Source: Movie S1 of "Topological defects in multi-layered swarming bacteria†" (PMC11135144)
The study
The authors film Bacillus subtilis colonies swarming on soft agar, about 7 µm (seven cell widths) thick, and compare cell orientation, flow and topological defects (points where the local cell orientation is undefined) with the theory of two-dimensional active nematics.

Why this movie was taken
It accompanies the basic description of the swarm, seen from above. Cells are wild-type strain 3610 (about 1 µm × 7 µm) carrying a fluorescent protein, shown in grey; which of the green or red labels is not stated for this movie. The single-layer data come from a layer near the colony bottom. Overlaid symbols are computed, not fluorescence: following the paper's colour code, red marks +1/2 defects and blue marks −1/2 defects, with lines giving their orientation. The movie opens with a title card; whether it has other sections is unsure. The clock is in milliseconds (3980 in the last frame). Acquisition is given as 50 frames per second; the microscope field is 150 µm × 150 µm. No scale bar is seen in the supplied frames.

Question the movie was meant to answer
How do the cells move and orient in the swarm, and where are defects of each type found over time?

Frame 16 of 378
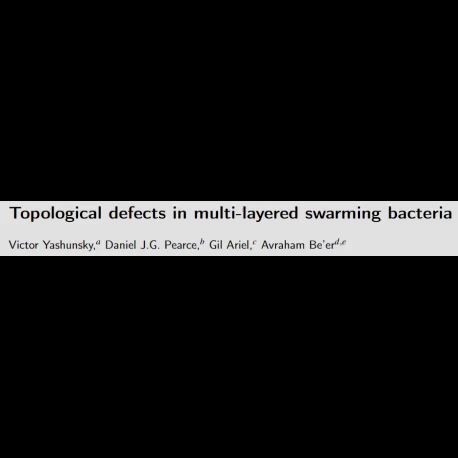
The system is a swarm of *Bacillus subtilis* 3610, a dense, wet film of rod-shaped cells spreading over soft agar, here about seven cell widths deep. From other work, each swarmer carries many flagella, whose rotary motors bundle the filaments and push the cell along its long axis, while secreted surfactin lowers surface tension and helps the film spread. At roughly 1 µm × 7 µm, crowded rods tend to align by steric contact, and their swimming stirs the shared fluid, so neighbours travel together in short-lived streams and whirls. Alignment is head-tail symmetric, which is why the authors treat the swarm as an active nematic. Where differently oriented groups meet, local orientation becomes undefined: comet-like +1/2 defects, which theory predicts should propel themselves, and three-fold −1/2 defects, which should be carried passively. The open question is whether this two-dimensional picture holds when cells can probably also slip between layers, and where each defect type appears over time.

The swarm's present state cannot be judged, because this frame is only the title card: no cells, defect symbols or clock are shown yet. Cell alignment, motion and defect positions all await the first frames of the fluorescent cells.

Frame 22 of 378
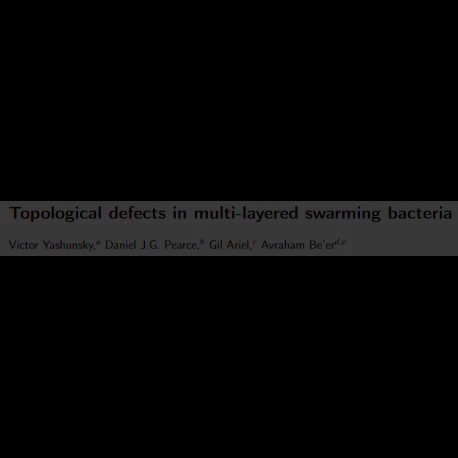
The swarm is still out of view: the title card is only fading out, so the dimming is an editing transition and not a loss of cell fluorescence. No cells, defect symbols or clock have appeared, and nothing can yet be said about how the bacteria move or align.

When the cells do appear, the first test of the active-nematic picture will be whether neighbouring rods share an axis over several cell lengths, and whether they travel along that axis, as flagellar propulsion would predict. In other swarms of this species, cells move at tens of micrometres per second, so at 50 frames per second a cell should probably shift by about a micrometre or less between recorded images, a small part of its 7 µm length. That would make it possible to follow streams and defects continuously, though cells leaving the imaged layer could still vanish abruptly.

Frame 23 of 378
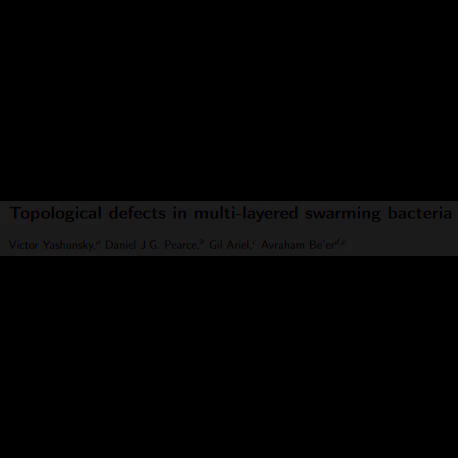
The swarm has still not come into view: the title card has only faded further, with no cells, defect symbols or clock, so this interval carries no information about how the *B. subtilis* cells move or align. The darkness around the card is empty video, not a cell-free region of the colony.

One point is worth holding ready for the first cell images. A single image can show which axis the rods share and where that order breaks down, but not which way the cells are swimming, because a rod's outline looks the same from either end. Telling a stream moving one way from a patch of aligned cells passing in opposite directions will need successive frames, and so will testing whether +1/2 defects propel themselves while −1/2 defects are merely carried.

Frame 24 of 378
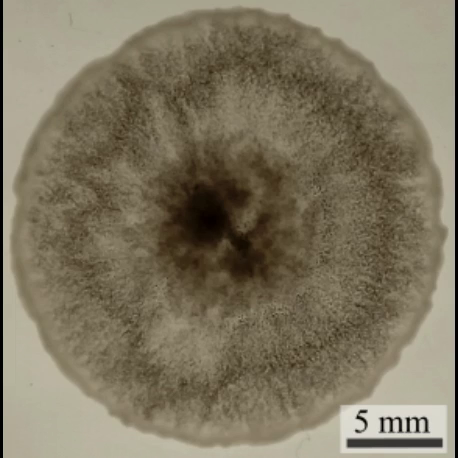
The *B. subtilis* colony first appears whole, as a swarm that has already spread over the agar to about 23 mm across by the 5 mm bar. Its nearly circular outline, with only small scallops, suggests roughly equal advance in all directions. From other work, swarmers spread this way by combining growth, flagellar motility and a surfactant-wetted film.

The dark, patchy centre is probably the inoculation site, where older cells have piled up thickly. Around it lies a thinner, grainy zone with some radial streaks, and then a smoother rim roughly 1 mm wide, probably the thin, advancing swarm. Contrast here comes from how the colony blocks or scatters light, so darkness suggests thickness or cell density, not fluorescence.

The visible grains are far larger than a 7 µm cell, so they cannot show cell alignment or defects. The 150 µm microscope field would span less than 1% of this diameter, and spreading cannot be judged from one view.

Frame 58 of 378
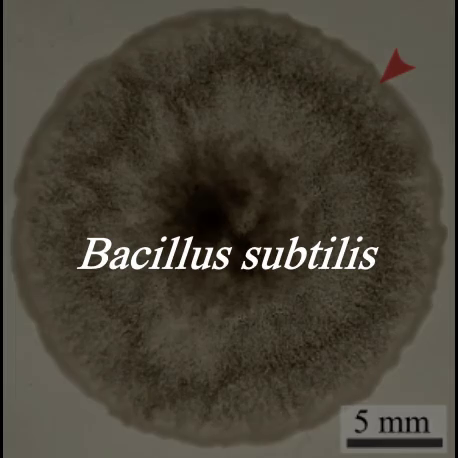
The *B. subtilis* colony shows no advance or internal rearrangement over this interval. Its scalloped outline, dense centre and grainy zone keep the same form, so this is probably a still photograph and says nothing about swarming speed. The final darkening is a video fade, not a change in the cells.

What is new is an arrowhead at the colony margin, probably marking where the cell-level recording was made; it is not a defect symbol. The margin would be a sensible place to look: in other *B. subtilis* swarms, cells just behind the front have fresh nutrients and swim vigorously in a thin, wet film, whereas older interior regions can become thick, less motile and matrix-rich. Here the paler, smoother rim fits a thinner layer, but brightness alone cannot show whether its cells are moving. If the recording does come from there, its behaviour should be read as that of the active swarm, not of the whole colony.

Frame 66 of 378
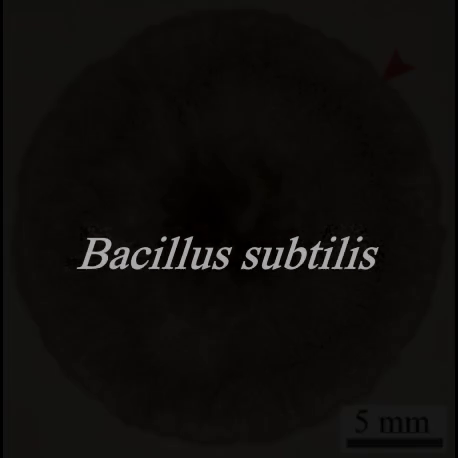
The *B. subtilis* colony did not visibly change: its margin, dense centre and grainy zone keep the same form as the whole picture, including the label, fades to black. No cells or defect symbols have appeared, so orientation and flow remain untested.

The still colony does not imply still cells, because spreading and swimming run at very different speeds. In other *B. subtilis* swarms the edge advances by millimetres to about a centimetre per hour, roughly 3 µm per second at most, whereas individual cells swim at tens of micrometres per second. Over the recording's nearly 4 seconds, the edge would therefore probably move no more than about 10 µm, while a cell could travel a path of around 100 µm. Most cell motion should then be local circulation within the film, with only a small net outward drift, so the colony can be treated as nearly fixed while cell alignment keeps rearranging.

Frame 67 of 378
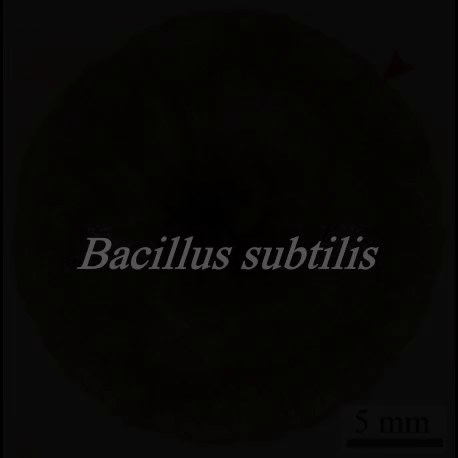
The *B. subtilis* colony did not visibly change: its outline stays in place while the picture and label fade almost to black, so this interval adds nothing about how the cells move or orient.

Growth can largely be set aside as a direct driver of what the cell-level recording will show. In rich medium *B. subtilis* takes roughly 20 minutes or more to double, so over 4 seconds a cell would lengthen by well under 1%, and few cells in the field would finish dividing. In other, non-motile bacterial colonies, growth and division push rods apart and create defects over minutes to hours. Here, any reorientation within a second or so would instead point to flagellar thrust, collisions and the fluid flow they stir up, probably with some exchange of cells between layers.

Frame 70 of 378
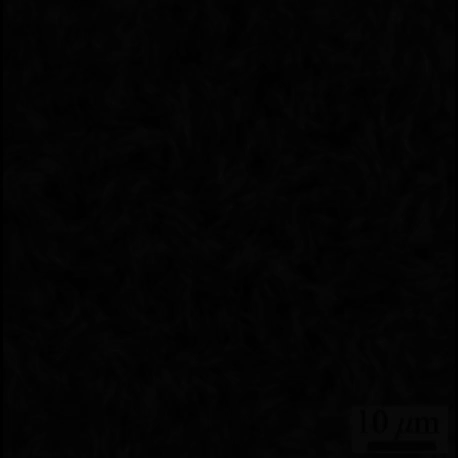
The *B. subtilis* swarm now appears at the scale of single cells, as a crowded layer of rods that share an axis only in small patches. The rods run side by side over roughly one to two cell lengths, steeply in one patch and obliquely or in a curve in the next. This fits steric alignment that is repeatedly broken up, probably by swimming, collisions and the flow they stir. Places where such patches meet are where defects could sit, but no defect symbols or clock are visible yet, and one still view cannot show swimming direction.

By the 10 µm bar, this view spans about 67 µm, less than half of the stated 150 µm field. By the same bar, however, the rods look only about 4 µm long, well short of the stated 7 µm, so the cells may overlap or tilt, or the bar may not suit this view; distances in micrometres are tentative here. The fluorescent cells are still very dim because the video is fading in. Dark gaps between them may be fluid or cells outside the imaged layer, so they cannot yet be read as cell-free space.

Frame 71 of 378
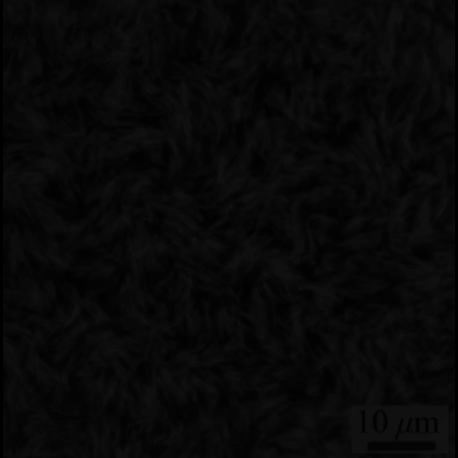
The *B. subtilis* cells have not visibly moved: the same rods, bends and dark pockets keep their places as the picture brightens, so this is probably a held image fading in, and neither stalled swimming nor rising fluorescence should be inferred.

The clearer view shows that the alignment bends more than it breaks. Rods in several places follow continuous arcs, including a U-shaped turn around a dark pocket that spans about 15-20 µm, or two to three cell lengths, so my earlier estimate of patch size was somewhat low. Such bends fit the known mechanics of rear-flagellated "pusher" cells, which drive fluid outward along their axis; in theory that flow amplifies small bends in aligned rods until +1/2 and −1/2 defects form in pairs. The tight turn is a candidate +1/2 site, but no symbol confirms it. Many visible segments are shorter than 7 µm, perhaps because cells overlap or tilt out of the layer.

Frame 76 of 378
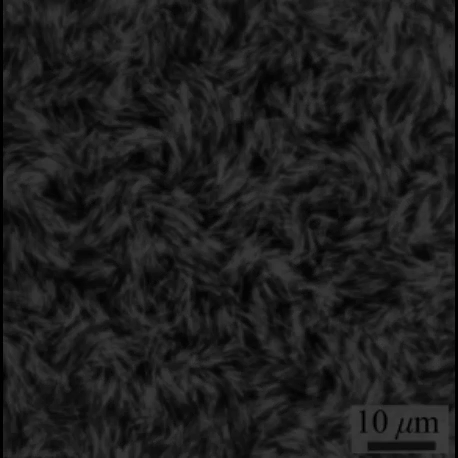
The *B. subtilis* cells have still not visibly moved. The same arcs, tight turns and dark pockets keep their places while the whole view, label included, brightens evenly, so this remains a held image fading in, and it says nothing about swimming or the lifetime of the alignment.

The clearer rods do help explain how the layer bends. A *B. subtilis* cell is known to be stiffened by its thick, pressurised wall, so the broad arcs are probably made of many nearly straight cells, each turned slightly from its neighbour, rather than of cells that are themselves strongly curved. Stiff rods pack poorly around a sharp turn, which may be why several dark pockets, about 2-3 µm wide, lie beside bends or where differently oriented patches meet. Cells tilted or displaced out of the imaged layer could leave the same gaps. No defect symbols or clock have appeared.

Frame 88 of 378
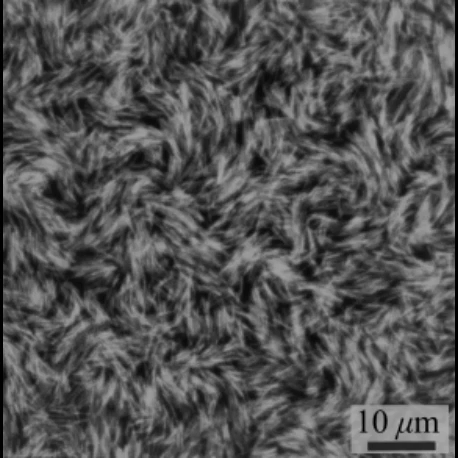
The *B. subtilis* cells have not visibly moved: every arc, kink and dark pocket keeps its place while cells and label brighten together, so the held image is still fading in and the fluorescence itself has not risen.

At this contrast the layer looks crowded almost everywhere, with rods pointing in all directions across the view and no single shared axis. If this is near the colony margin, outward spreading is not visibly combing the cells into line; local contacts and swimming-driven flow probably dominate their orientation. In one steep patch, neighbouring rods tilt first one way and then the other, forming a chevron-like bend. That is compatible with the bending expected of pusher swimmers, but overlapping cells at different depths could look similar. Swimming direction and defect positions still cannot be read.

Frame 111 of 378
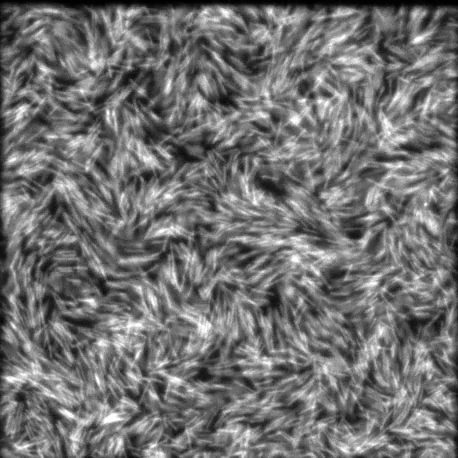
The *B. subtilis* cells are now visibly swimming and reorienting. After the held image gives way to a different live field, whole groups shift together and much of the alignment is remade within about a dozen frames. Rods look only slightly smaller than in the held view, so the magnifications differ little. If this is the 150 µm field, the rods are about 8 µm long, close to the stated 7 µm, whereas the earlier bar would make them about 4 µm; the 150 µm field is probably the better guide, and distances read from that bar may be roughly half their true size.

Near the centre, an oblique bundle about five cell lengths long opens at one end into a fan, with its rods ranging from nearly flat to steep. A dark pocket beside the fan drifts by roughly a cell length and lengthens. Neighbours turning together suggests flagellar thrust and shared fluid flow, with steric contact keeping them side by side; some rods may also have been replaced by cells from other layers. Growth is far too slow to do this.

The fan's edges are plausible defect sites, but no symbols mark them yet.

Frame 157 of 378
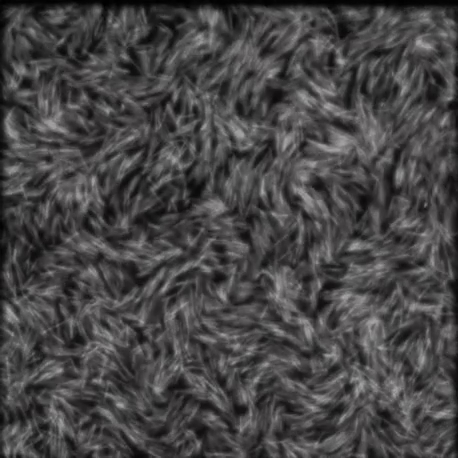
The swarm keeps tearing down and rebuilding its alignment: within 46 frames the fan and its oblique bundle are gone, and none of the earlier patches near the centre can be recognised. The cells did not scatter at once. Rods beside the fan first curved into an arch, which sharpened and advanced toward its convex side by roughly two cell lengths (if the field is 150 µm), with a dark, cell-poor seam along its front. It then broke into crossing, differently oriented rods.

An arch travelling head-first is what theory predicts for a +1/2 defect among pusher swimmers, whose bent alignment drives flow toward the head. The arch is therefore a good candidate, though no symbol confirms it, and a group simply swimming that way could look similar. The break-up probably reflects collisions with neighbouring streams, perhaps with cells entering from other layers. The final dimming is another video fade, so it does not indicate lost fluorescence.

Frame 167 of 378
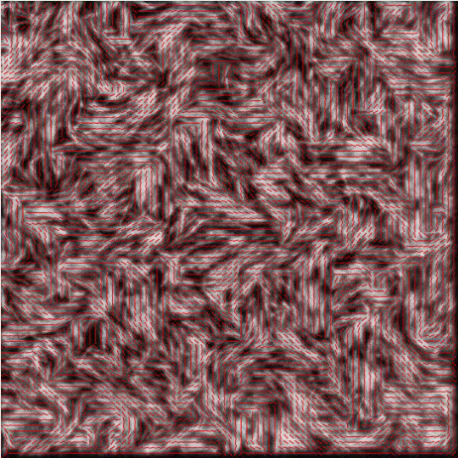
The swarm did not remodel itself in this interval: one recording dissolves into another view of *B. subtilis* cells, which then holds the same pattern as it brightens. The replaced patches and rising brightness say nothing about swimming or fluorescence.

What is new is a computed map of the cells' shared axis, drawn as short headless lines. These lines cover the layer and so are probably the local orientation field rather than +1/2 defect symbols. They suit rods whose alignment has no head or tail, and therefore do not show swimming direction.

The map supports the earlier picture of patchy order. Nearly parallel rods form bands that curve smoothly in places and elsewhere meet another group almost at right angles within about a cell length, if this is the 150 µm field. Steric contact probably maintains the bands, and the abrupt junctions are plausible defect sites. The many strictly horizontal and vertical lines may partly reflect how the map was drawn, so they do not establish preferred swimming axes.

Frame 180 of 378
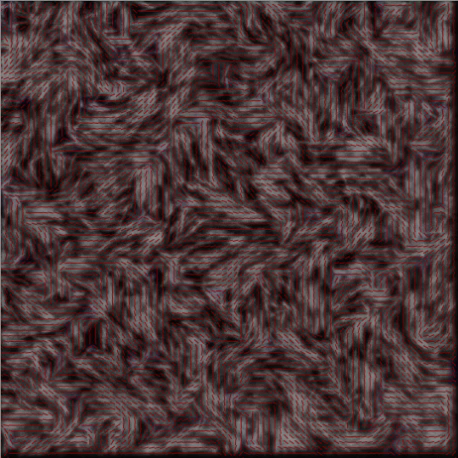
The *B. subtilis* cells did not visibly move or reorient: bands, bends and junctions all keep their places while this held, mapped view dims. The darkening is a fade. Faint new tints, perhaps incoming defect symbols, are too weak to place.

The still view does let the alignment be read as geometry. Near one side of the field, rods wrap around a tight U roughly two cell lengths wide (if the field is 150 µm), a candidate +1/2 defect. Nearby, a steep bundle about five cell lengths long abuts flatter bands on both sides, so abrupt junctions lie close to smooth bends. Stiff rods probably bend collectively where the turn is gentle, but where streams collide or cells overlap in depth, alignment breaks instead. In nematics, defects arise in opposite pairs, so −1/2 sites should be about as common. Lines running along the image border probably reflect the computation, not cells aligning at a wall.

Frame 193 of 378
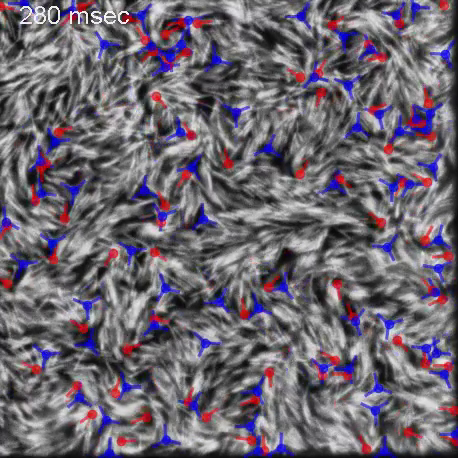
The swarm is swimming again, now with its defects marked, and its alignment is broken at many points: roughly sixty-five to eighty of each type, in similar numbers. The mapped still was probably the start of this recording, because its streams persist into the first marked frames. If the field is 150 µm, typical spacing is only one to two cell lengths. Similar numbers fit opposite defects forming and cancelling in pairs, and many do sit within a cell length of a partner.

One +1/2 defect, at the tip of the long flat stream, appears to advance about 7 µm in 120 ms, round end leading and aligned rods trailing. A nearby −1/2 wanders only about 2–3 µm. This single comparison fits self-propelled +1/2 and passive −1/2 defects, although cells carrying the stream forward could contribute.

Other pairs come and go within 40-60 ms, notably around dark pockets, where several shrink to one. Some probably annihilate as rods realign; others may be detection flicker or cells changing layers. Dense clusters near the field's edge may partly be a border effect.

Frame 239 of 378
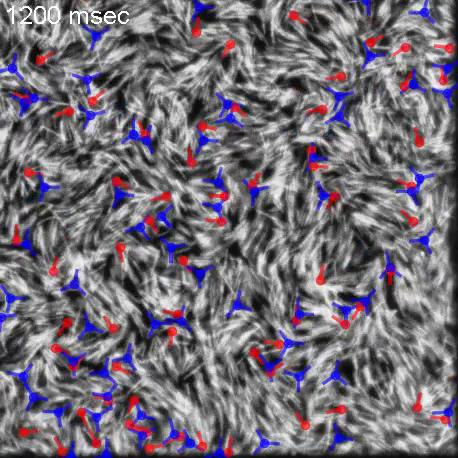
The swarm is turning over its alignment while keeping its overall disorder: in 0.92 s almost every stream is replaced, yet each defect type stays near sixty to seventy. Loss and formation therefore roughly balance, as in a statistically steady active nematic.

The long flat stream shows how order is lost. The +1/2 at its tip runs into a knot of opposite defects by 400 ms and is gone by 440 ms. Within about 0.3 s the rods behind it tilt and curve around a widening dark pocket, and by about 0.45 s steeper bundles occupy their place and the pocket has closed. This fits the bend instability expected of pusher swimmers, although colliding streams or cells moving between layers could also do it. At tens of micrometres per second, a cell would swim only one to three lengths meanwhile.

Beneath the former stream, a tight knot of opposite defects at 740 ms loosens by 780 ms, while another gathers about three cell lengths away by 820–900 ms. Crowding is therefore brief and local; annihilation and detection flicker could both contribute. By 1200 ms defects crowd one corner, while long oblique bands nearby hold few. The earlier side-edge clusters have thinned, so a fixed border effect cannot explain them alone.

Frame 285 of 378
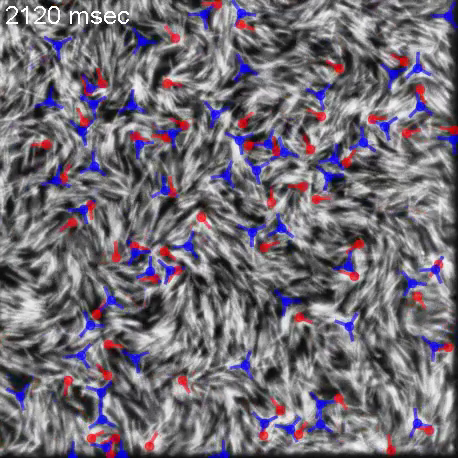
The swarm builds a new band and then breaks it by bending, much as it lost the long flat stream. Near the centre, rods wheel between two +1/2 defects about 16 µm apart at 1580 ms (if the field is 150 µm). The defects run in opposite directions, heads leading, to about 40 µm apart by 1820 ms. The rods trailing behind them line up as a flat band at least five cell lengths long with few defects inside, so self-propelled defects appear to lay down order in their wake. The nearer end of the band soon loses its +1/2, which meets a −1/2; both are gone by 1960 ms.

The band arches by then, and at 1980 ms a fresh +1/2 and −1/2 appear touching each other at the top of the arch. The +1/2 advances round end first while the −1/2 lags, and they are about 10 µm apart in a sharp chevron by 2120 ms. This is a pair created where the bend is strongest, as a pusher bend instability predicts, though a colliding stream could also have folded the rods.

The crowded corner largely clears by 1500 ms, so that cluster was also transient. Each type stays near fifty-five to seventy, so formation and loss remain balanced.

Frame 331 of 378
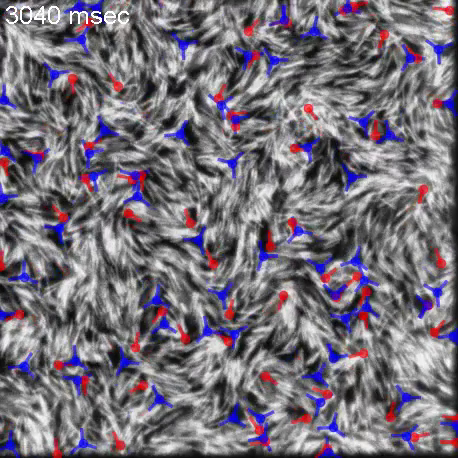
The swarm takes down the chevron, partly by straightening it and probably through defect cancellation. The apex +1/2 can be followed almost frame by frame: it advances about 12 µm head-first in 0.3 s (if the field is 150 µm), most of it in the first 120 ms, at a pace like that of swimming cells. A −1/2 and a second +1/2 appear together behind it at 2140 ms, drop out for one frame and return, then sit in the fold until about 2320 ms. By 2340 ms both are gone together, and by 2420 ms only the apex +1/2 remains at the rounded end, with steep rods trailing behind. Loss of an opposite pair fits annihilation, although the earlier one-frame gap shows that detection in this fold is unsteady.

Meanwhile a flat stream presses against steep rods near the centre, and opposite defects line up along their junction like beads. That line breaks up by 2580 ms, showing that colliding streams, as well as bending bands, concentrate defects. A bright, poorly resolved patch beside one pair may be overlapping or tilted cells, hinting at motion between layers.

By 3040 ms another arch has formed with a +1/2 at its apex, beside a dense cluster. Each type still numbers roughly fifty-five to seventy.

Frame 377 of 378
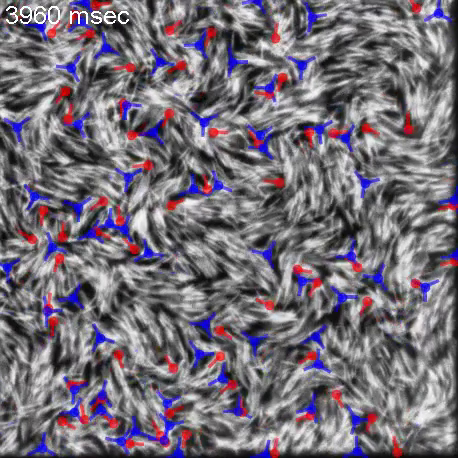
The swarm keeps clearing some defects while crowding others elsewhere. The dense cluster beside the arch falls to about two pairs by 3200 ms, and by 3340 ms defects crowd the lower flank instead, thinning again by 3660 ms. Meanwhile the oblique cells left of centre join into an almost defect-free band about seven cell lengths long (if the field is 150 µm), which then bends while a +1/2 enters it from the crowded flank. Other defects follow, reach a peak near 3740 ms, and are mostly gone by 3900 ms. This third bending band again fits pusher instability, though the incoming defects make a colliding stream equally plausible here.

Within its curve, a +1/2 moves head-first about 8 µm between 3660 and 3880 ms and closes on a −1/2 that ends within a few micrometres of where it began. The two come to touch, drop out for a single frame at 3840 ms, return, and are both gone from 3900 ms. They probably annihilated, although cells changing layers could erase a pair too, and extra pairs flashing beside the −1/2 make its identity less certain.

Each type still averages roughly fifty-five to seventy, so the swarm ends much as it began: locally aligned, globally disordered, and continuously remade by swimming.

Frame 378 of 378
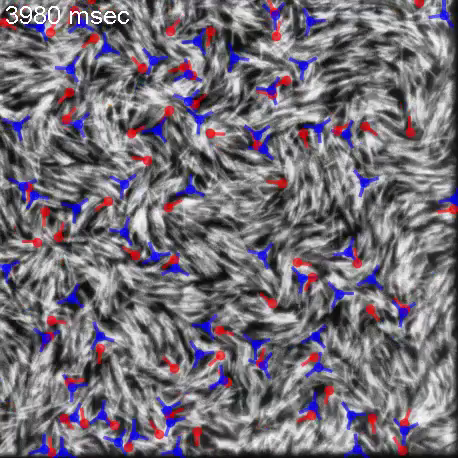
The swarm barely moves in these 20 ms: the rods keep nearly the same streams and bends, as expected if a swimming cell covers about a micrometre or less. Yet roughly a quarter of the marked defects are lost and nearly as many appear. Left of centre, three −1/2 and two +1/2 become a single −1/2, and closer to the centre two −1/2 flanking a +1/2 also leave one −1/2. Elsewhere, new opposite pairs appear. The net charge in each group is unchanged, as nematic topology requires when defects arise or vanish in pairs.

Because the cells beneath hardly reorient, these pairs probably mark crossing or overlapping rods where a small tilt, or detection noise, tips the computed axis. A pair's disappearance alone is therefore weak evidence of annihilation; a defect seen closing on its partner over several frames is stronger. Isolated defects persist at arches and junctions. A few +1/2 shift about 1 µm head-first, but some −1/2 move 1–2 µm too, so this single step cannot test self-propulsion.

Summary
This *B. subtilis* swarm is a crowded film whose cells, known to be flagella-driven, align by contact and stir shared fluid. Stills show a colony about 23 mm across (frames 24–66), then rods aligned over only a few cell lengths (frames 70–88). Live cells turn together in fans and arches (frames 111–157). The swarm flows at about 15 µm/s on average, near the roughly 25 µm/s known for multilayer swarms (PMC6419441). Distances assume the stated 150 µm field, which suits the rods' length better than the still's 10 µm bar.

In the defect-marked recording, order repeatedly forms and fails; half the memory of local alignment is lost in under 0.2 s. A long, flat stream at 280 ms is replaced within about 0.45 s. Two +1/2 defects then run apart and leave a flat band between them (1580–1820 ms). The band arches, and an opposite pair is born at its bend and separates (1980–2120 ms). A third band bends and is invaded by defects (3340–3740 ms). Each type stays near fifty-five to seventy, so creation and loss roughly balance. Pusher-type bending instability probably drives this, but colliding streams or cells changing layers could contribute. Growth is far too slow.

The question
The movie answers much of it. Cells move in short-lived streams and whirls: neighbours within about a cell length flow together, and beyond two to three lengths they tend to flow oppositely. Where rods are well aligned, they flow nearly twice as fast along their axis as across it. They share an axis over one to two cell lengths, with no global order.

Both defect types occur throughout and in similar numbers. They crowd the same places, in clusters that move from site to site: +1/2 at the rounded ends of arches and tight turns, −1/2 where differently oriented groups meet, mixed clusters at junctions. Followed over the marked recording, persistent +1/2 defects drift head-first at about 19 µm/s, with no sideways bias; about four in five 120 ms steps go that way, in every quarter. The unmarked recording gives about the same drift. The cells around a +1/2 flow the same way, at about 10 µm/s. This supports self-propelled +1/2 defects in an extensile, pusher-driven system (PMC8791053). The −1/2 defects still wander about 2–3 µm in 120 ms. One layer cannot show vertical exchange.

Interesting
1. Smooth, nearly defect-free bands fail by bending, in three examples, and in one an opposite pair is seen to be born at the bend. Long alignment may itself be unstable, as expected for pushers. Fairly sure of the pattern, less of the cause. Test: measure bend growth against swimming speed, for example by slowing the flagellar motors.

2. Two +1/2 defects separating head-first leave a well-aligned band in their wake, which then buckles. Defects may thus build order as well as mark its loss. Sure of this case, unsure how common it is. Opposite defects also line up where streams collide (2420 ms). The link with dark pockets is weak: surroundings of −1/2 defects average only about 5% darker than random places, and those of +1/2 less. Test: average alignment behind many +1/2 defects, and image several depths at once with a fluid dye.

3. Many defects are fleeting: about 40% of marked defects are seen in one 20 ms frame only, and these +1/2 defects sit closer to an opposite partner (about 3 µm) than lasting ones do (about 7 µm). Between 3960 and 3980 ms, several pairs vanish or appear while the rods barely move. Even lasting pairs can blink for one frame. Overlapping cells or detection noise probably cause this, so apparent creation and annihilation rates may be inflated. Fairly sure of the flicker, unsure of its source. Test: vary the smoothing scale, require minimum lifetimes, and compare with swarms confined to one layer.

